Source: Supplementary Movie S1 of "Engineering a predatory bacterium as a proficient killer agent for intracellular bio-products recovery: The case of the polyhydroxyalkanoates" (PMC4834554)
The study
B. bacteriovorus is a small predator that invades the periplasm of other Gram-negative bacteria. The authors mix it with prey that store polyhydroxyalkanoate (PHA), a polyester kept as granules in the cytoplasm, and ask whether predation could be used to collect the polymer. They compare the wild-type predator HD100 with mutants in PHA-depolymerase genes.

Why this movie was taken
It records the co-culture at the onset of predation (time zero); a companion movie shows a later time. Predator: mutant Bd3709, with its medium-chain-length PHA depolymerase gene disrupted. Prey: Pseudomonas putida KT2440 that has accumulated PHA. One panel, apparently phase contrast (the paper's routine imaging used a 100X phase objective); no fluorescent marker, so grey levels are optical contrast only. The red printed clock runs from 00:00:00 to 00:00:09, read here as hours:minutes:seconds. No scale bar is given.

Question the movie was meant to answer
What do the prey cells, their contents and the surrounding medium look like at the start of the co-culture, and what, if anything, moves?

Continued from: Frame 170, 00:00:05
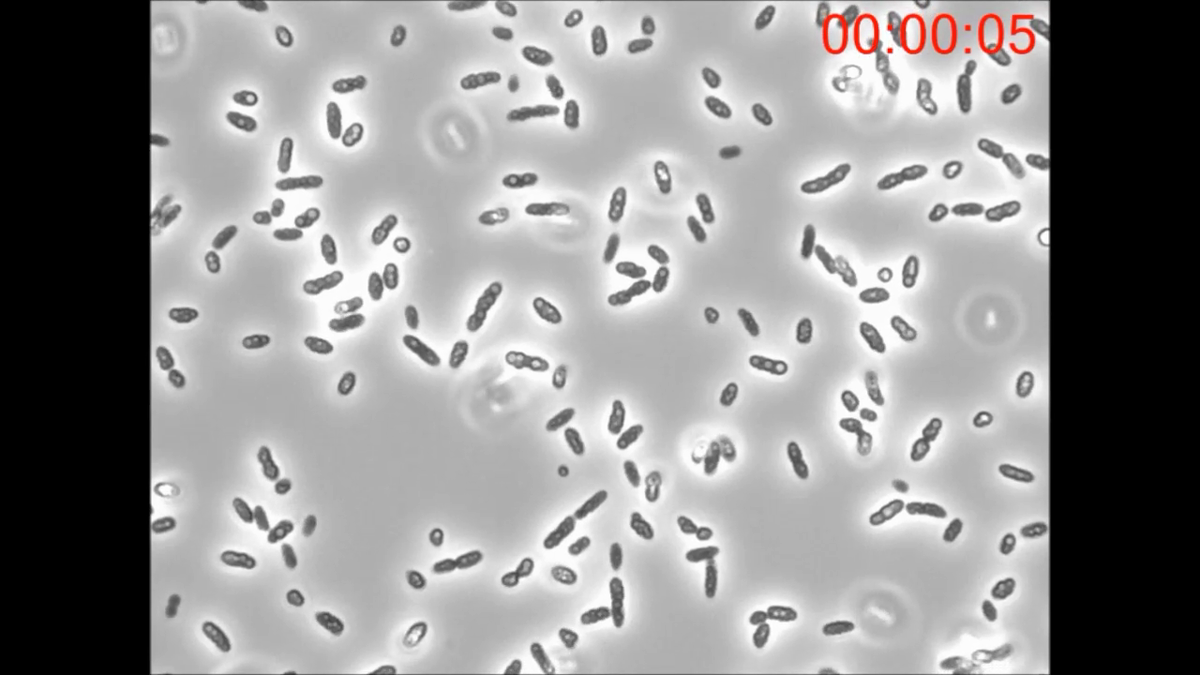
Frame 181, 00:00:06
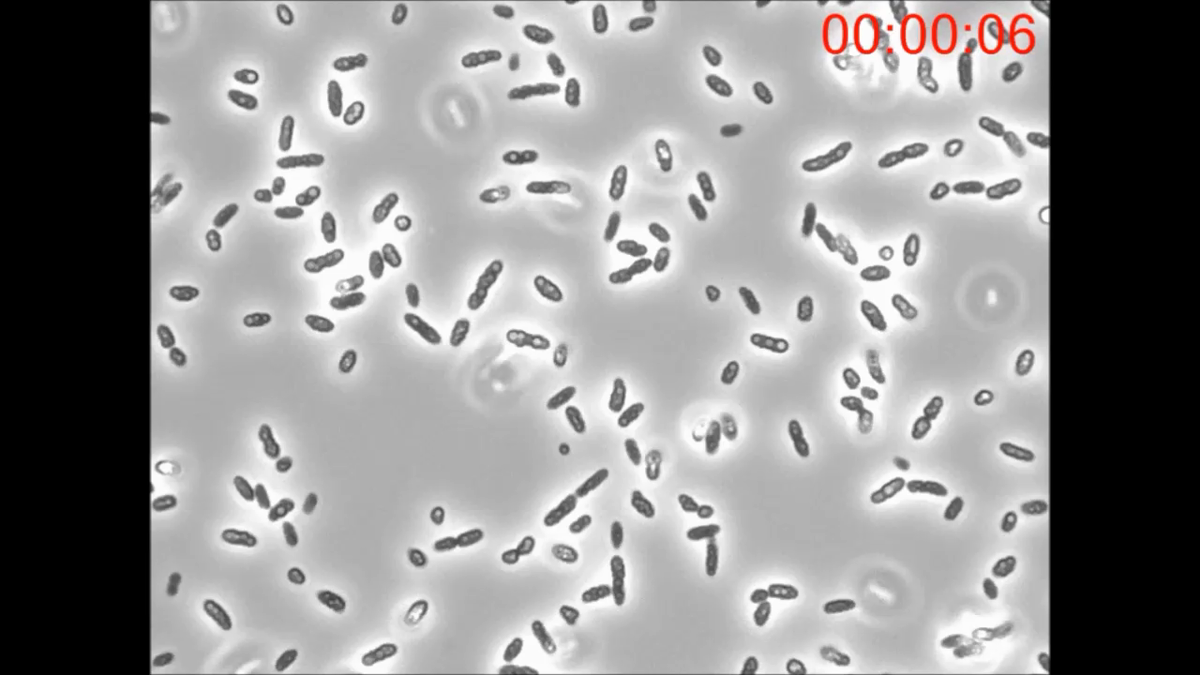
With the traveling P. putida cell out of view, nothing in the co-culture visibly travels. Once the shared stage drift of somewhat under a cell length is subtracted, settled and out-of-focus cells keep their places, and the only independent movements are small pivoting motions of loosely held rods.

The out-of-focus cells scattered across the field also shift only with the settled prey. A micrometer-sized cell truly afloat should wander visibly within seconds, so these are probably held at another depth, for example on the opposite glass. Their stillness therefore neither proves nor excludes slow flow in the chamber. Among the many prey in view, sustained displacement has been clear in only one.

Settled prey keep their rod shapes and refractile PHA inclusions, and the cells newly in view at the field's edge arrived by drift. No predator attachment, rounding, lysis or granule release is resolved, consistent with predation having barely begun.

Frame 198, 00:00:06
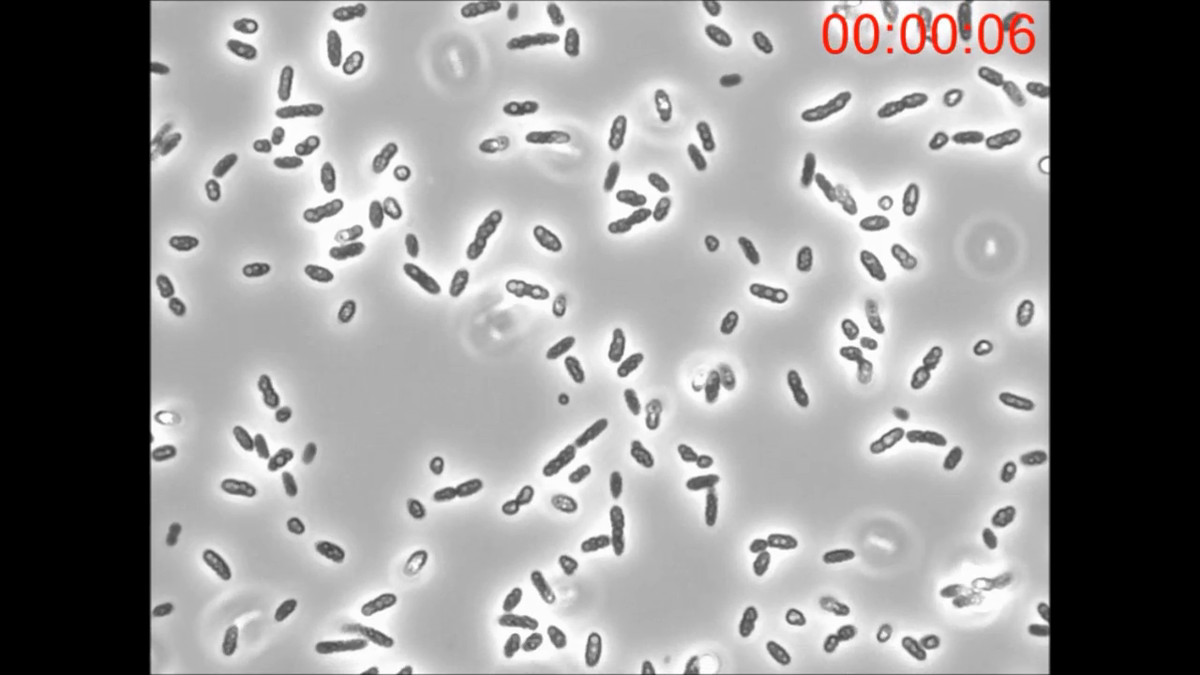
One settled prey cell changes its posture. In a close pair near a small ringed body, one rod that has been rocking swings its long axis outward by tens of degrees and, within about a fifth of a second, goes from dark to a pale, bright-centered outline; it stays so while its partner remains dark. Because only this cell changes, and does so as it swings, whole-field defocus cannot explain it. The cell has probably tilted or lifted at one end, changing how its refractile contents are seen; PHA synthesis or breakdown would be far too slow. Brownian motion of a loosely attached rod is enough, and other loosely held rods rock too. A predator nudging it is possible, but none is resolved.

Its outline stays closed, and no prey visibly rounds, lyses or releases granules. The remaining cells, including the out-of-focus ones, move only with the stage drift of nearly two cell lengths, and cells newly in view arrived by that drift.

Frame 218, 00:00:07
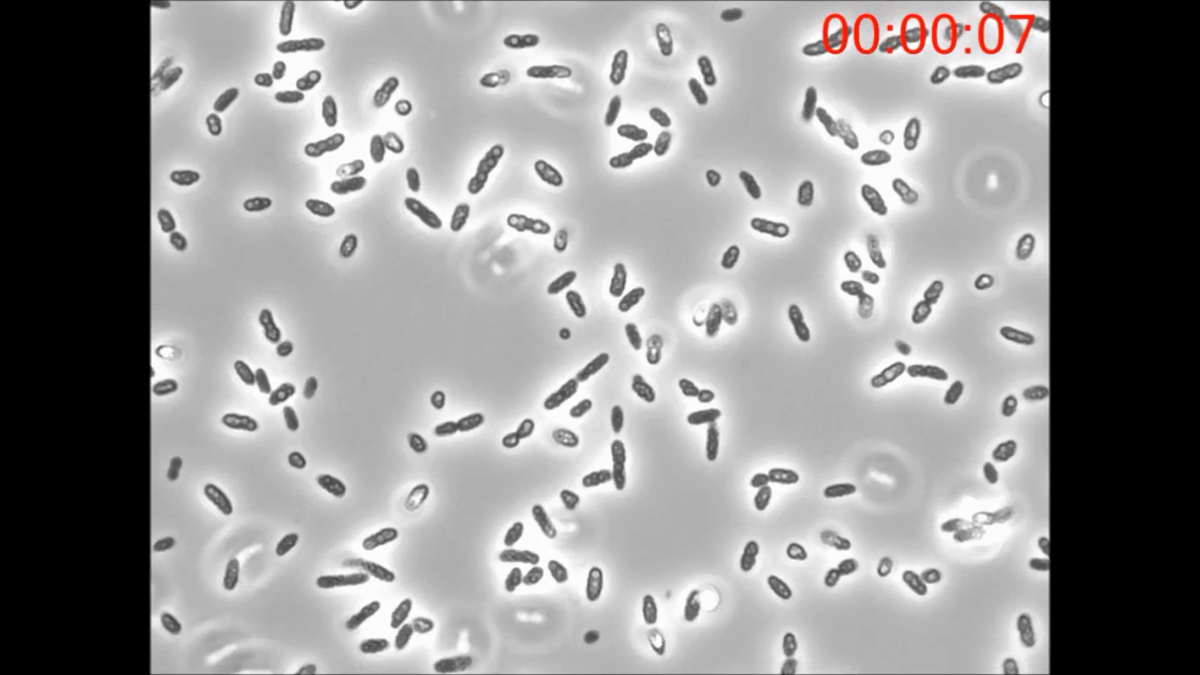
The settled and out-of-focus prey show no independent travel: they all shift together with the stage by a little over two cell lengths. The prey cell that turned pale in the close pair keeps that look and a closed outline, but its brightness still varies a little as it rocks. Its change of tilt or height has therefore lasted, and it has not progressed toward lysis.

Drift brings a smooth, bright round body fully into view, touching a dark, slightly curved rod. It is wider than the PHA inclusions inside neighboring cells, so a single released granule is not the simplest reading; an upended, lifted cell or older debris is likelier. It was already partly visible at the edge, so its formation was not seen. A tiny dim speck nearby is small enough for a predator, but it only follows the drift, so it shows no Bdellovibrio swimming.

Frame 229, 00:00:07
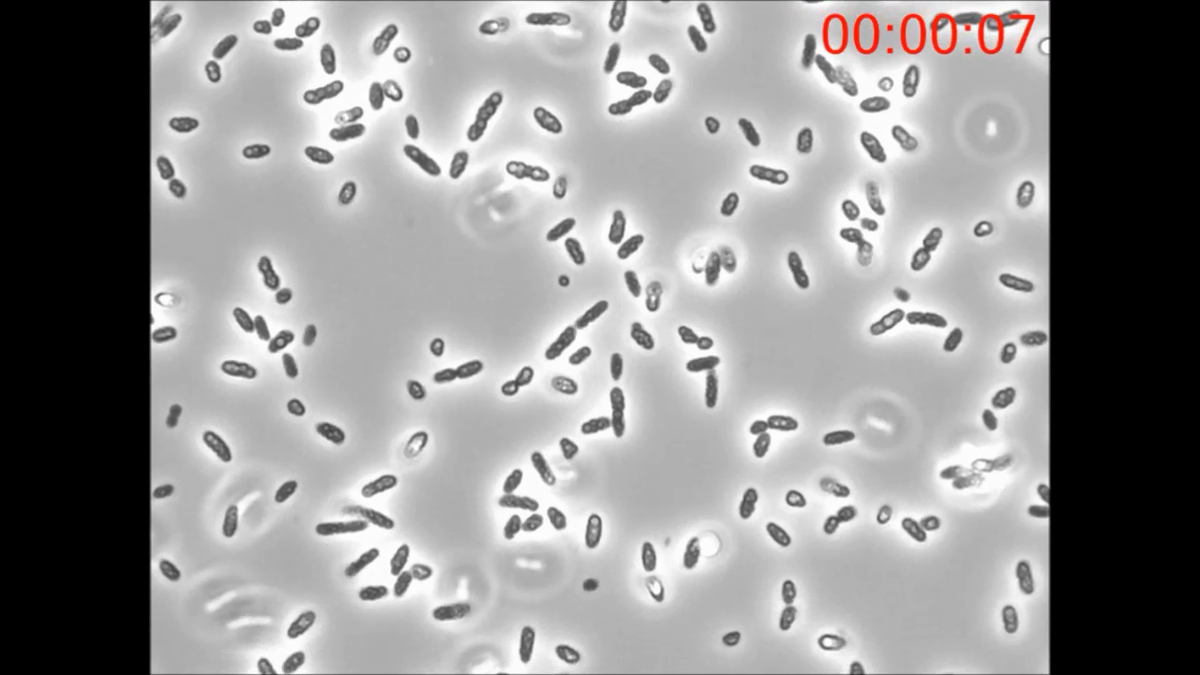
The settled prey stay intact and in place, and no independent swimming can be seen. Both settled and out-of-focus cells shift together by about two cell lengths, which is stage drift.

The bright round body, the curved rod it touches and the nearby speck keep their spacing, so that group is probably stuck to the glass, and nothing shows the speck to be an active Bdellovibrio. The prey cell that turned pale keeps its closed outline and still rocks slightly against its dark partner, as a loosely attached, tilted rod would.

Knobbly prey retain their refractile inclusions, as expected while their envelopes hold. In other work with E. coli as prey, about 95% of prey were invaded by 30 minutes, and bdelloplasts were still present 5 hours after mixing [PMC10127604], so the lack of rounding or PHA release here says little about the Bd3709 mutant's ability to prey.

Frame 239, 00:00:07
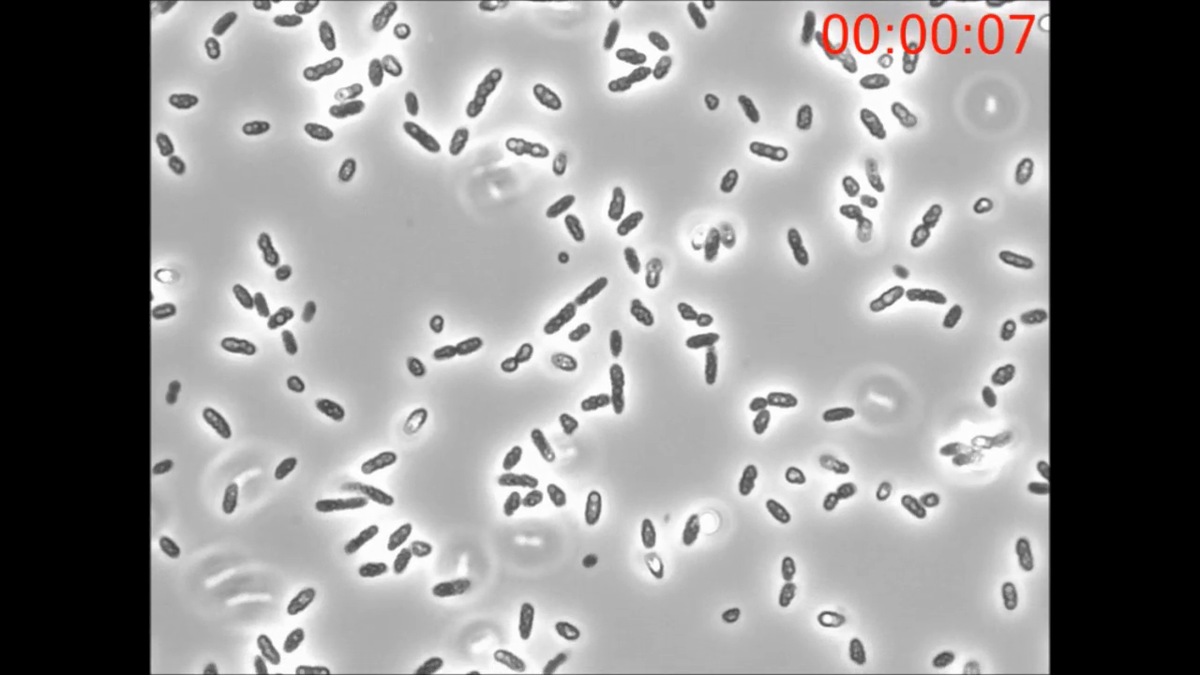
The co-culture does not visibly change: over this fraction of a second the settled and out-of-focus cells all shift together by a little under one cell length, again from stage drift. Neither the out-of-focus cells nor the tiny speck by the bright round body travels independently. Rods newly in view arrived by drift.

The settled prey keep their PHA arrangement. Several carry granules in a row along the cell's long axis, while others look more uniformly dark, so stores probably differ between cells, though tilt and focus also affect this. In other work on P. putida, the granule-associated protein PhaF, which also binds DNA, localizes granules within the cell and helps share them between daughters [PMC3574117], which may explain such rows. A pinched, dumbbell-shaped pair, probably late in division, does not separate, as expected when division takes far longer than this interval. No rounding, lysis or polymer release is seen.

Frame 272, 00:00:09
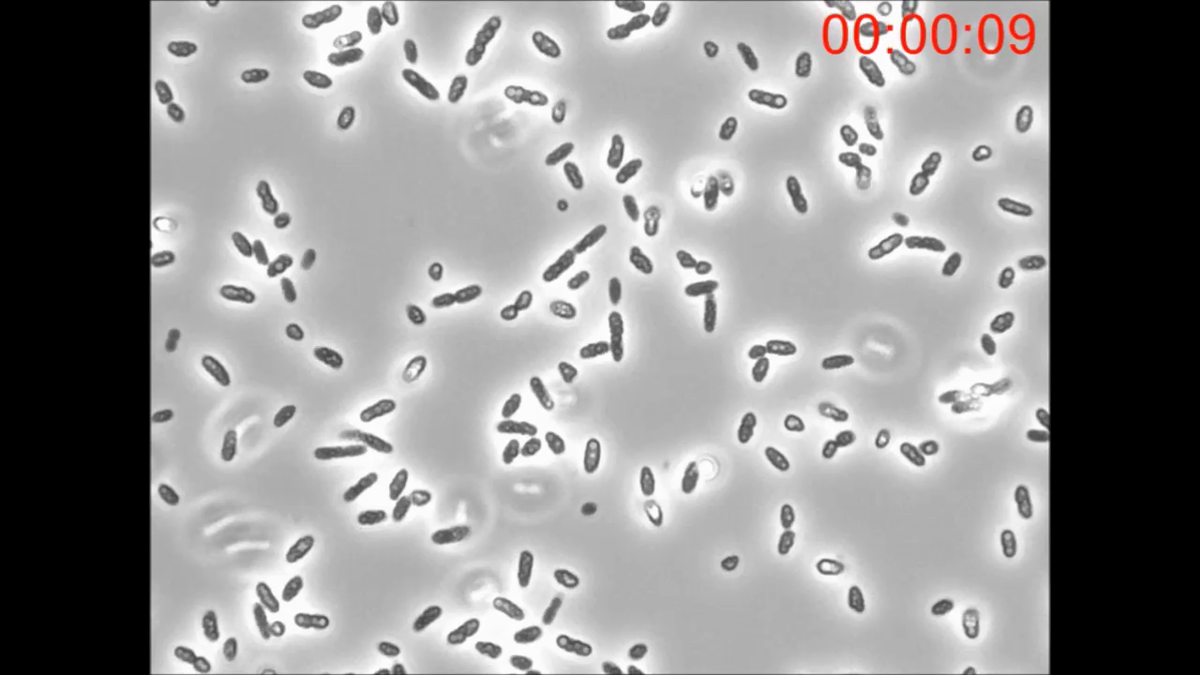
The co-culture still consists of intact prey, with no sign yet of predation. Over a little more than a second, the settled and out-of-focus cells shift together by nearly two cell lengths, which is stage drift, and none visibly swims.

The prey cell that had turned pale swings back toward its earlier posture late in the interval and darkens most of the way again, just as drift carries the pair to the edge of the field. This reversal fits a loosely attached rod tilting and settling back. Envelope damage or PHA breakdown would not be expected to undo itself so fast.

The pinched pair has not separated. Rods arriving by drift also carry rows of refractile inclusions, as expected while PHA stays inside intact envelopes. No Bdellovibrio, bdelloplast or lysis can be identified, so this is a baseline for later predation, not a test of the Bd3709 mutation.

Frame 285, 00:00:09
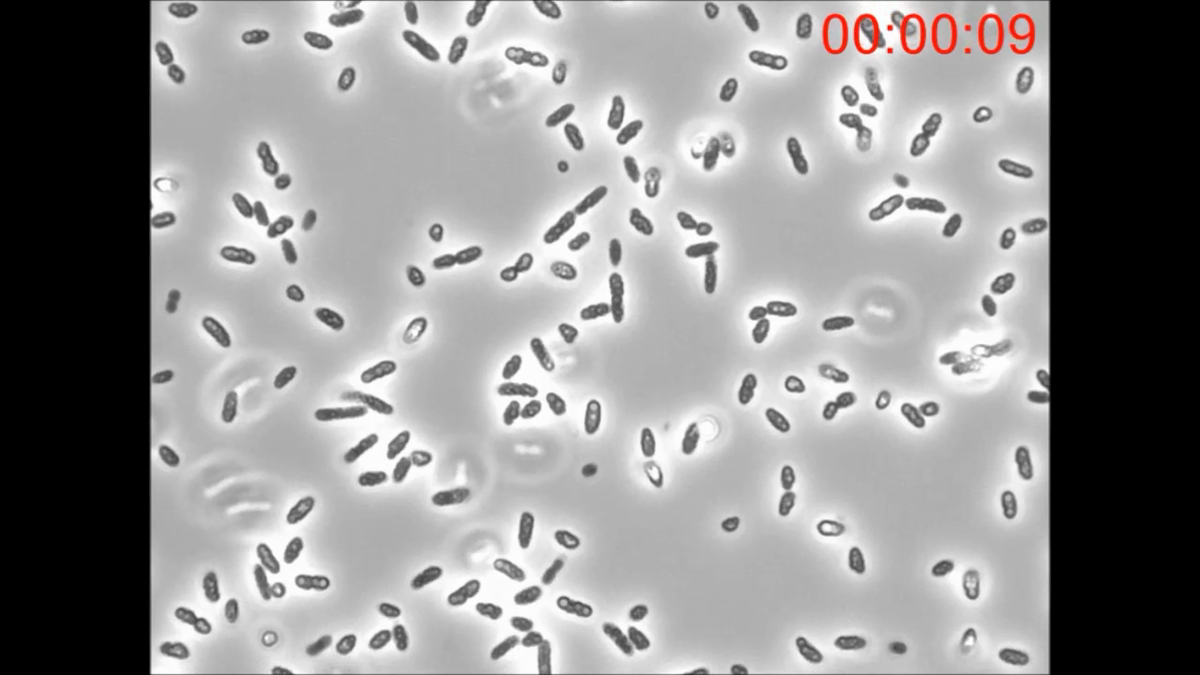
The co-culture stays at its pre-predation baseline: no cell visibly swims, rounds, lyses or releases polymer over this fraction of a second. Settled and out-of-focus P. putida shift together by about one and a half cell lengths, which is stage drift, and this carries the pair with the rocking, once-pale rod out of view.

Most out-of-focus cells also keep their orientation, including two that lie nearly parallel beyond the settled layer. A freely suspended rod would probably rock and wander, so several of these cells may be stuck to a second glass surface; even the defocused cell that turned earlier did so about a fixed center.

The constricted, figure-eight prey remain joined, and the inclusions keep their arrangement, as expected for PHA inside intact cells. A ringed round body enters by drift, so nothing shows that it formed here or is a bdelloplast.

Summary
Bdellovibrio normally enters a Gram-negative prey cell's periplasm, digests its contents and lyses it. Disrupting Bd3709 should spare more of the prey's PHA. At 00:00:00 most *P. putida* are intact, phase-dark rods; many carry refractile inclusions consistent with PHA, often in rows beneath a knobbly outline, while some smaller rods look uniformly dark.

From 00:00:00 to 00:00:05 one cell travels about 15 cell lengths on a nearly straight path, passing over several settled rods and going out of focus. It moves at about two lengths per second near the glass and up to about five when defocused. It never stops, and it leaves the field during 00:00:05.

One settled rod swings outward and pales at 00:00:06, keeps rocking, then swings back and largely darkens by about 00:00:09, as drift carries it from view. Common displacement is stage drift. No lysis or granule release is visible.

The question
The movie answers this largely for the prey. The starting state is clear: mostly intact rods with inclusions, in largely clear medium with a few pale clumps, ringed bodies and out-of-focus cells. One cell makes a sustained journey. What drives it is open: flagella, slow flow or a pushing predator. The other cells do not exclude flow; the defocused cell followed most closely pivots about a fixed center and so is attached. The slide that grows from about 00:00:04 to 00:00:09 is drift.

No free-swimming predator is seen crossing the clear medium. The companion 24 h movie shows dozens of small dark moving specks, probably predators, around bright round bodies that fit released polymer, so similar swimmers here should have been noticed. Predators already attached, or hidden in the bright halos around prey, would be missed. Attachment remains unanswered, and there is no control to test the mutation.

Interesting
1. One PHA-loaded prey cell travels while most stay put. I am sure that the movement is sustained and directed but unsure of its driver. Its pace is below that measured for swimming *P. putida* [PMC5711944], it moves partly sideways to its long axis, and it is faster away from the glass, all of which suit slow flow. Inert tracer beads, non-flagellated prey and labelled predators would separate the causes.

2. One rod of a close pair pales as it swings at 00:00:06 and largely recovers as it swings back about three seconds later, while its partner stays dark. Reversible tilting or lifting of a loosely attached rod is the best reading; a predator's nudge is possible. Paleness alone should therefore not be scored as damage. Focal stacks with a membrane-permeability dye would test it.

3. Ringed and round bodies already exist at 00:00:00, and a larger bright body touches a rod at 00:00:07. They may be end-on cells, damaged prey or free polymer. They could be mistaken for bdelloplasts or released granules later. I am sure that they are present early, but not what they are. Nile red, a membrane dye and counts in predator-free prey would identify them.

